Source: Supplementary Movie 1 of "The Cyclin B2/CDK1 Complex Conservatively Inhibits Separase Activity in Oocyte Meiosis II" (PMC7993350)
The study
The authors collect ovulated metaphase II oocytes from ICR mice, inject some with mRNA for a non-degradable cyclin B2 (Δ50cyclin B2), trigger parthenogenetic activation without sperm using 10 mM strontium chloride in calcium-free CZB medium, and test what cyclin B2 does in the second meiotic division.

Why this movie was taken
It is part of the check of intracellular calcium during activation. From the order of citation it should be the control oocyte, with Movie 2 the Δ50cyclin B2 oocyte; no label in the frames seen confirms this. One oocyte is shown, loaded with the calcium dye Fluo-4 AM (green, brighter when calcium rises; 488 nm excitation), on a confocal time-lapse system. Images were collected twice per minute; no clock or scale bar is visible in the frames seen, and the total real duration is not stated.

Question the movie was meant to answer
How does the intracellular calcium signal of the oocyte behave over time during strontium treatment?

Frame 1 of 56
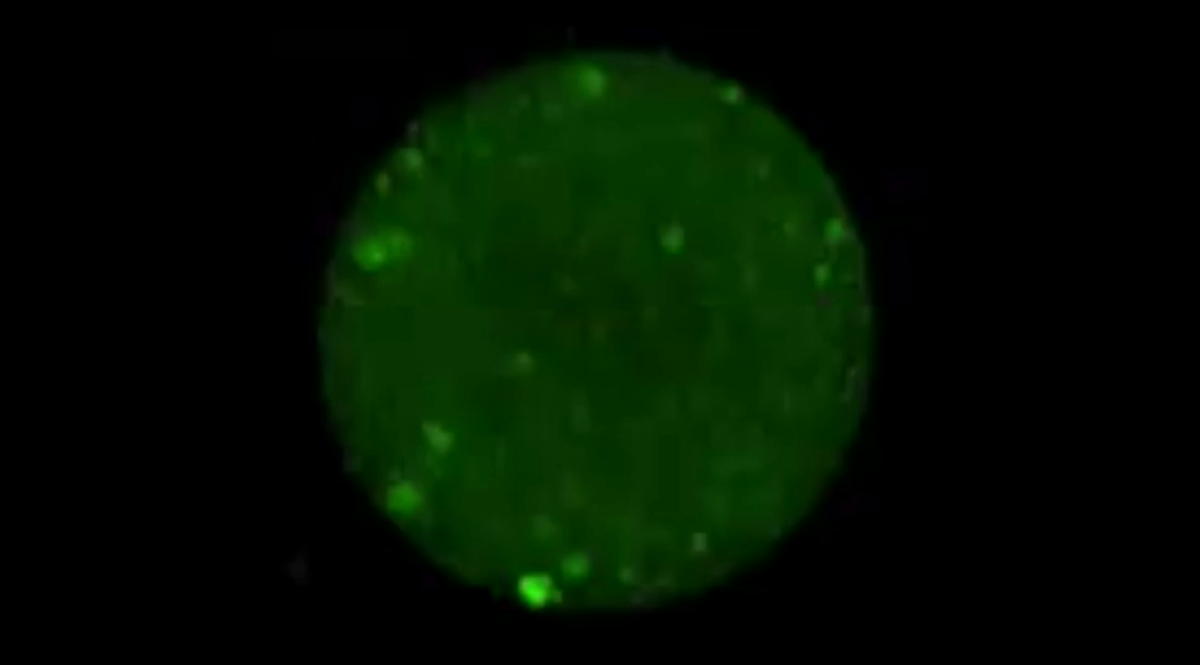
This mouse egg is arrested at metaphase of meiosis II and rests at low cytosolic calcium, with no release under way in this frame. Fluo-4 is dim and nearly even through the cytoplasm, with no wave front. From other work, the arrest holds because Emi2 restrains the APC/C, keeping cyclin B–CDK1 active and securin bound to separase. A sperm normally ends it by delivering PLCζ, which makes IP3 and drives repeated calcium release from the endoplasmic reticulum. Calcium then acts through CaMKII to destroy Emi2, freeing the APC/C to degrade cyclin B and securin.

Strontium bypasses the sperm. It enters through plasma-membrane channels, TRPV3 being a major route, and promotes opening of IP3 receptors, so the stores should discharge and refill in cycles. The movie asks whether this egg does so, presumably as the control for stabilised cyclin B2.

Bright spots, mostly near the cortex, stand out from the dim cytosol. They are probably dye trapped in vesicles or other organelles, since AM esters often compartmentalise, though one frame cannot exclude local calcium-rich sites. The spindle is unlabelled and no polar body is evident, so meiotic stage cannot be read here. Nor can the frame show whether strontium has already arrived.

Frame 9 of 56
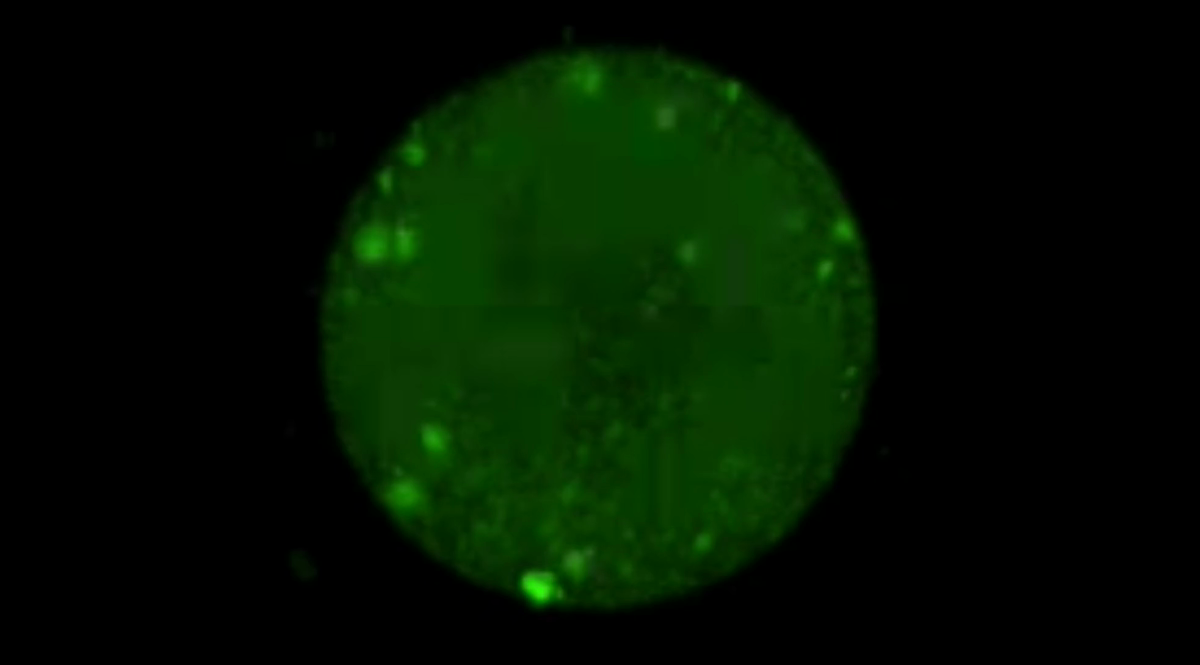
The egg is still between calcium releases: Fluo-4 in the cytosol stays low, with no wave and no cell-wide surge. At most the cytosol is slightly brighter than at the start, but the change is patchy and partly due to video compression, so I would not call it a rise yet. If each movie frame is one acquired image, this quiet stretch lasts about four minutes. A lag would fit strontium still entering and sensitising IP3 receptors until release becomes self-reinforcing, but when it was added is unknown. Fluo-4 also binds strontium, so a small baseline drift would not by itself prove calcium release.

The bright cortical spots keep their places and much of their brightness. That persistence favours dye trapped in organelles over local release, since calcium puffs in other cells fade within about a second. A few faint interior spots come and go, probably as vesicles drift through the focal plane.

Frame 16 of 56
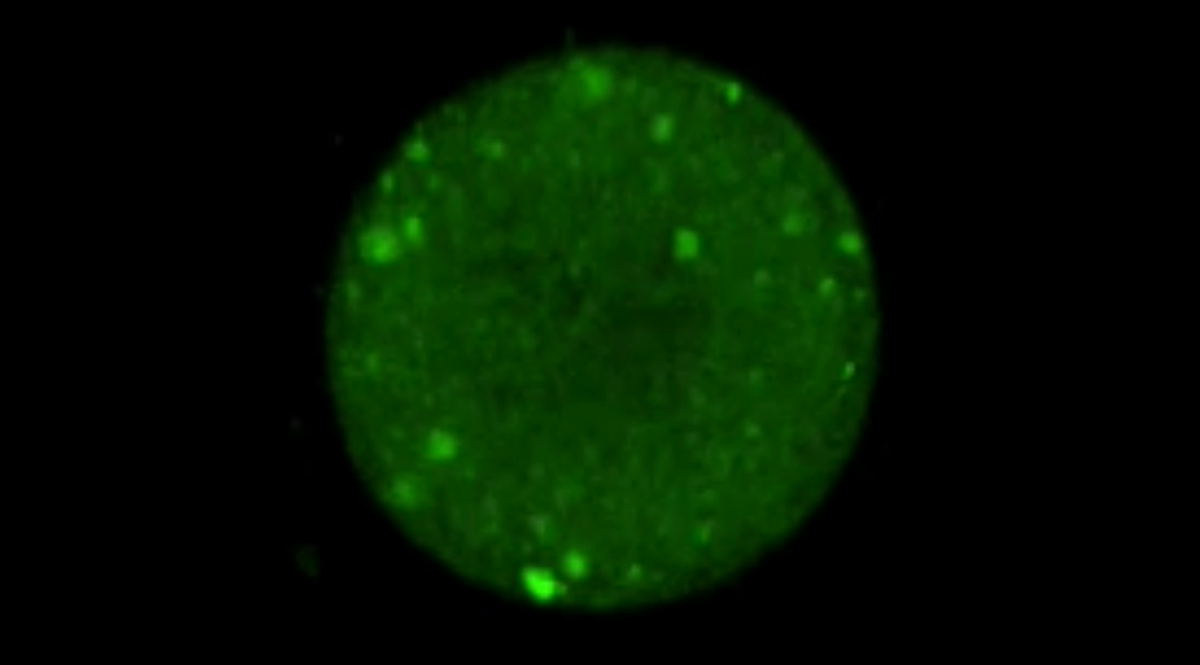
The egg has still not fired: cytosolic Fluo-4 stays low across the whole cell, with no wave, no local origin and no global surge. The cytosol is nevertheless creeping upward, by about a tenth over this stretch. The creep is evenly spread around the egg and shows when clear images are compared with each other, so it is more than frame-to-frame flicker. Slow strontium loading or a small calcium rise toward the release threshold would both fit, and the dye cannot separate them. The sampled frames show no transient, although a brief one could fall between exposures.

The clearest local change is one spot well inside the egg, which brightens over several frames while the cytosol around it stays dim and the cortical spots hold. A calcium puff would not last this long or stay so confined, so a dye-filled vesicle drifting into the focal plane is more likely. My earlier four-minute estimate is less secure, because some neighbouring frames are nearly identical and may be repeats.

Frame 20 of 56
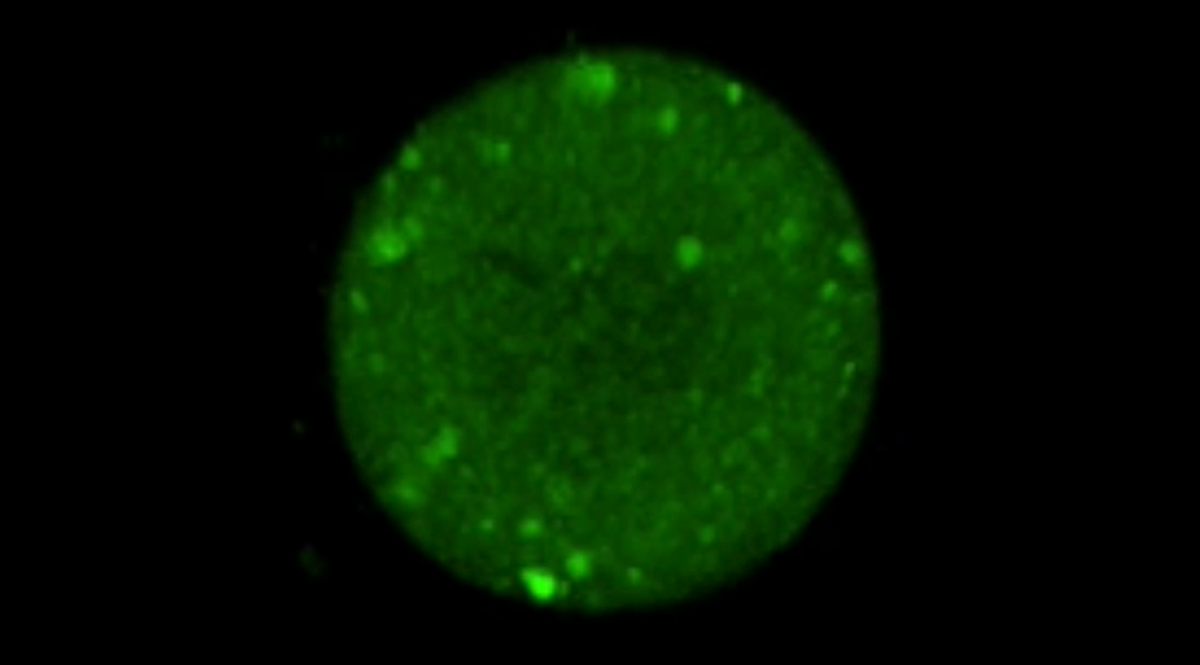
The egg is still waiting to fire. Fluo-4 in the cytosol stays low, with no wave and no global surge. The last image is sharper and more granular, which is a video refresh, but compared with the previous sharp image the cytosol is also about 6% brighter. The slow, even creep therefore continues, as expected if strontium is still loading or calcium is edging up toward release. It remains far too gradual to be a regenerative opening of IP3 receptors.

The bright interior spot persists, now round and slightly displaced, and several spots near the cortex have also shifted a little. This supports dye-filled organelles being carried in slowly moving cytoplasm, or small movement of the whole egg, over local calcium release. The central cytoplasm remains somewhat dimmer than the periphery. The spindle is an unlikely cause, since in mouse it normally lies beneath the cortex at metaphase II; uneven dye or organelle distribution is more plausible.

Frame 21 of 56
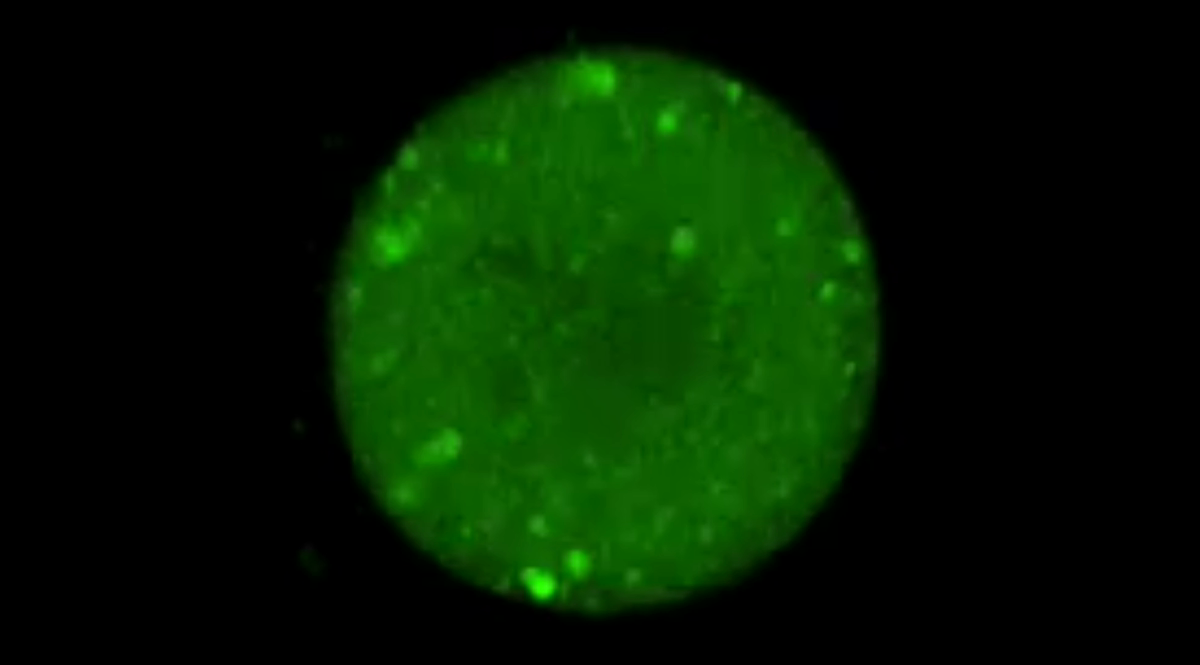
The egg is probably starting its first calcium release. Fluo-4 brightens by about a third through all parts of the cytosol in a single step, far more than the slow creep before it. The brightest cortical spot does not change, but it is already near the top of the display and cannot serve as a control. Better evidence against a change in illumination or gain is the faint debris outside the egg, which keeps its brightness. Calcium rising in the cytosol is therefore the better reading, with strontium bound to the dye a possible contributor. Heavy video smoothing makes the exact size uncertain, and the next frames must show whether the rise grows or falls back.

No wave front or starting site is visible. In mouse eggs a release wave crosses the cell within seconds, so images about 30 seconds apart would usually miss it. If this is release, strontium-sensitised IP3 receptors are probably now opening cooperatively, each released ion promoting further opening. The centre stays dimmer, as before, so the uneven dye or organelle distribution persists.

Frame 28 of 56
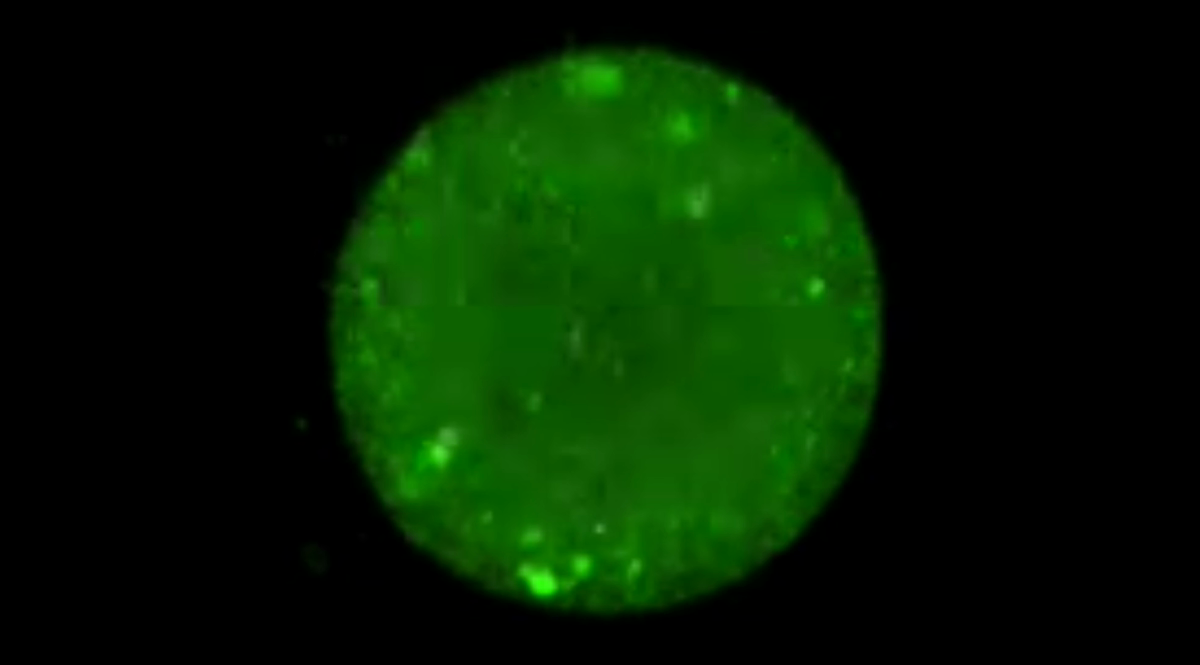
The egg completes a small rise and begins to recover. After the first step, cytosolic Fluo-4 climbs a little further over the next few frames, to nearly one and a half times its level just before the step, then slips back by several percent through most of the cell. A clear image at the peak shows the higher level, so video smoothing did not create it. A quick cell-wide rise followed by slow decline fits a modest calcium release through IP3 receptors, with SERCA and plasma-membrane pumps now removing some of the calcium, though the pumps are not reported here. Recovery is only partial, so strontium held on the dye may contribute to the raised level. The granular cytosol midway comes with image refresh, so it is not evidence of calcium puffs.

The organelles rearrange at the same time. The bright interior spot moves about 5 µm toward the cortex, assuming a typical egg diameter, while other spots shift differently, fade or stay put. The outline barely moves, so whole-egg drift cannot explain this. Dye-filled vesicles are probably being carried by cytoplasmic flow or actin-based transport, with some leaving the focal plane.

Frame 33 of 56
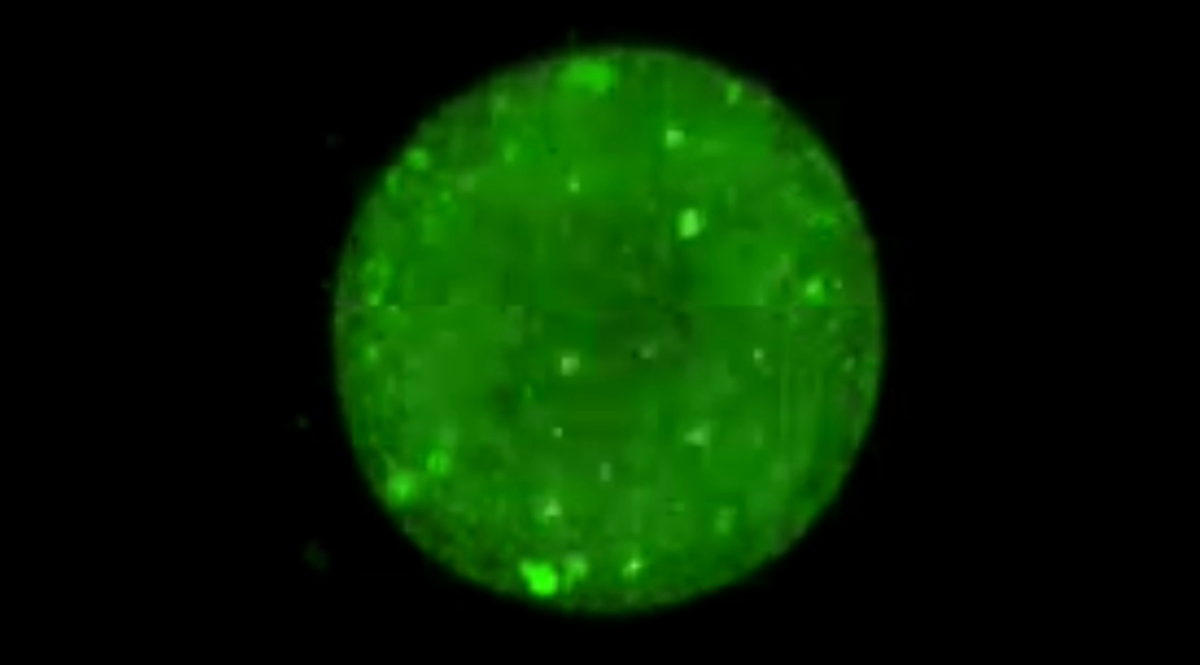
The egg's cytosolic calcium signal steps up a second time. Fluo-4 slips slightly further from its first peak, then jumps by nearly a fifth in one frame and edges higher, ending about a quarter above the low point. The jump involves all parts of the cell, while debris outside the egg does not brighten and the outline barely changes, so gain or focus fits poorly. Calcium leaving the endoplasmic reticulum through strontium-sensitised IP3 receptors is the likely source, with strontium on the dye possibly adding to it.

This second step starts from a level only partly recovered after the first, so the egg looks like one making repeated small releases on a rising baseline. No wave front or starting site is visible, as expected if a wave crosses the cell between exposures.

The large interior spot shifts slightly outward and then back inward, which weakens my idea of directed transport toward the cortex. Several small interior spots appear together in the last frame, more likely vesicles entering focus or sharper video than simultaneous calcium puffs.

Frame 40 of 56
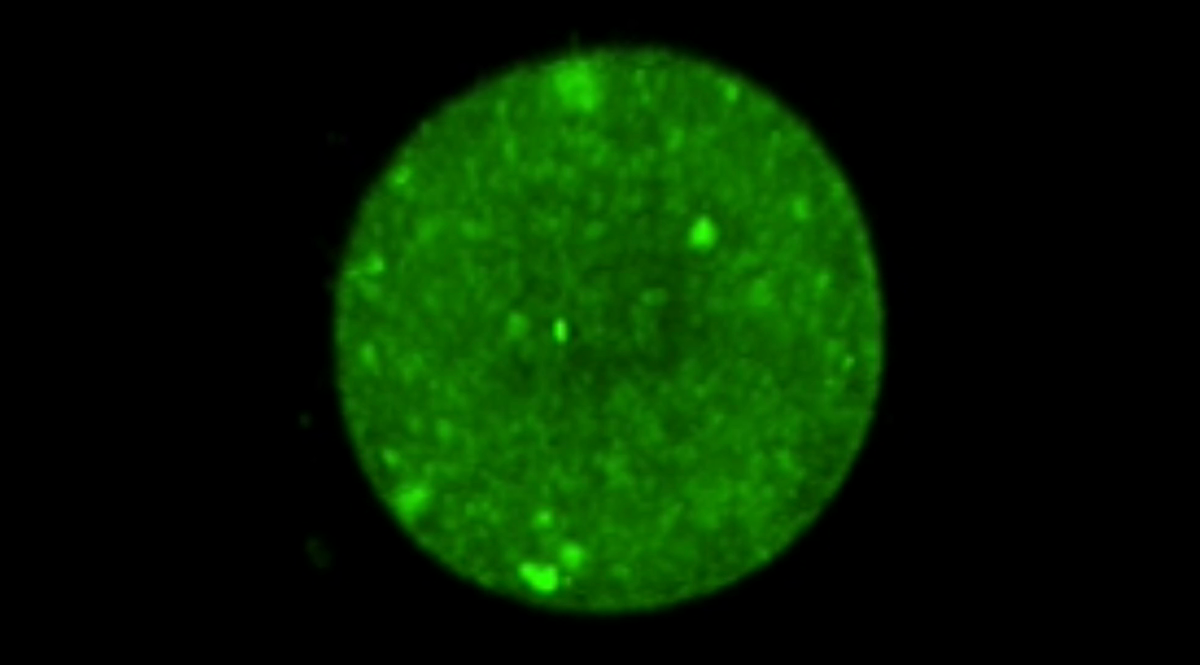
The egg's second rise has peaked and now partly recovers. Cytosolic Fluo-4 falls by roughly a tenth across much of the cell after the last note, but stays above its level just before the step. Some of the apparent fall comes from video refresh: between the two sharp images here the decline is only a few percent. Even so, those images are brighter than the sharp one before the step, so the rise itself was not a processing effect. Quick rise and slow, incomplete decline repeat the pattern of the first step. Pumps such as SERCA could be returning calcium to the stores, while continuing strontium or calcium entry keeps the baseline raised, but this movie cannot test either.

The organelles keep rearranging. One interior spot brightens and is gone within a few frames, a neighbour fades by the end, and another near the centre seems to move a few micrometres in one step, then stays nearly in place. The large interior spot lasts throughout. Spots that move and vanish independently over an even cytosol still suggest dye-filled vesicles moving with the cytoplasm or crossing the focal plane, rather than calcium release sites.

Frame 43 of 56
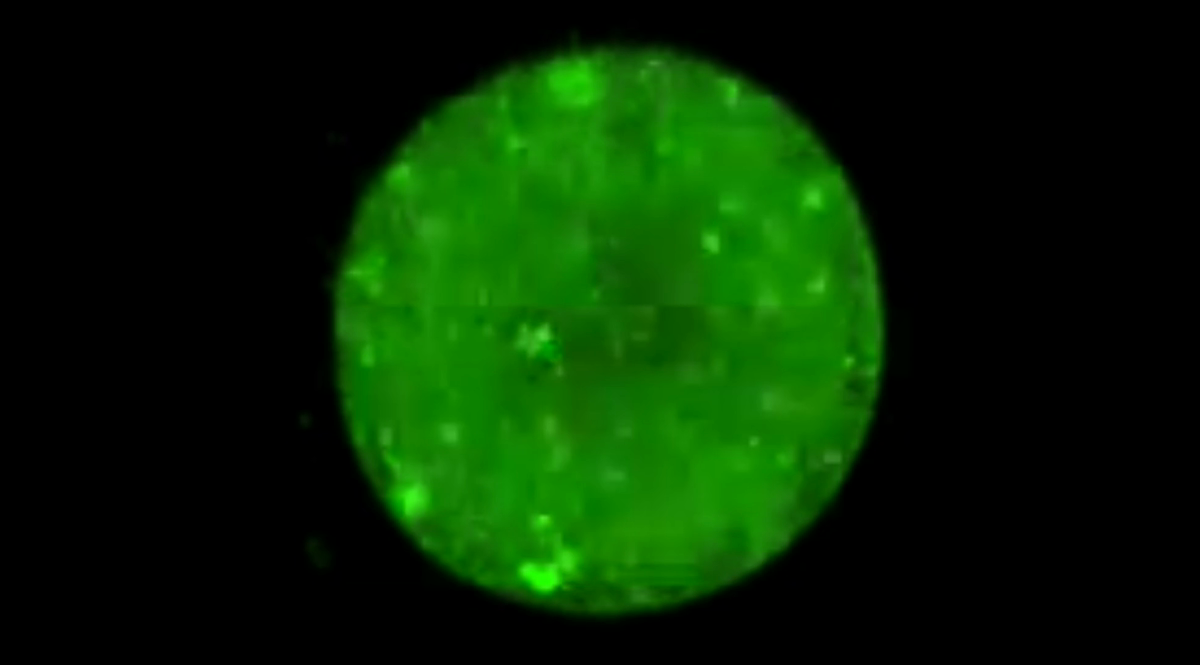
The egg's cytosolic calcium signal steps up a third time. Fluo-4 brightens across most of the cytosol by about a tenth in one frame right after the last note, holds, then climbs again, to roughly a fifth above its starting level here. The pattern matches the two earlier steps: an abrupt rise from a partly recovered level. Calcium leaving the endoplasmic reticulum through strontium-sensitised IP3 receptors is again the likely source, perhaps with strontium adding to the signal. The three steps begin about ten frames apart, or five minutes if each frame is one acquisition, which suggests a slow, small-amplitude cycle. The gain is modest and no wave or starting site is visible. Heavy compression smooths the cytosol, so the size of this rise is uncertain until a cleaner image confirms it.

The large interior spot, steady until now, dims and shrinks over the last two frames as it shifts slightly. Near the centre, two spots come to lie side by side and then blur into a cluster. Dye-filled vesicles moving through the focal plane, or the compression, could explain both.

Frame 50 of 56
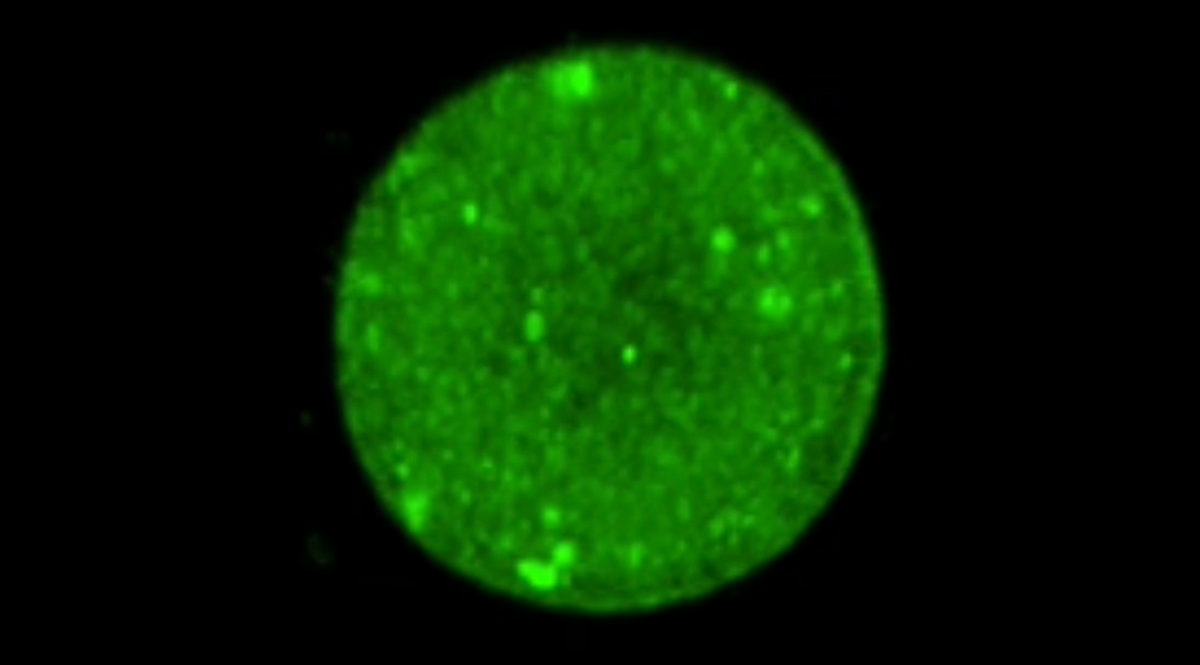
The egg's third rise peaks and then partly subsides. Cytosolic Fluo-4 edges to its highest level of the movie one frame after the last note, then falls slowly by several percent. The first sharp image is about a fifth brighter than the sharp one before the step, which confirms the rise despite the heavy smoothing, and the sharp image at the end is about 5% dimmer again. As before, the decline stops well above the level at which the step began. That fits another modest release with incomplete recovery, added to a baseline raised by slow strontium or calcium loading. No wave is visible.

The large interior spot is round and bright again once the picture sharpens, and the blurred cluster resolves into separate spots, so their earlier fading and merging were mostly compression. A small central spot shifts about 4–5 µm, assuming a typical egg diameter, then nearly stops. A neighbour vanishes, while others barely move. Such independent motion still suggests dye-filled vesicles carried through the cytoplasm or across the focal plane. No polar body bulges from the egg, so nothing visible indicates exit from meiosis II.

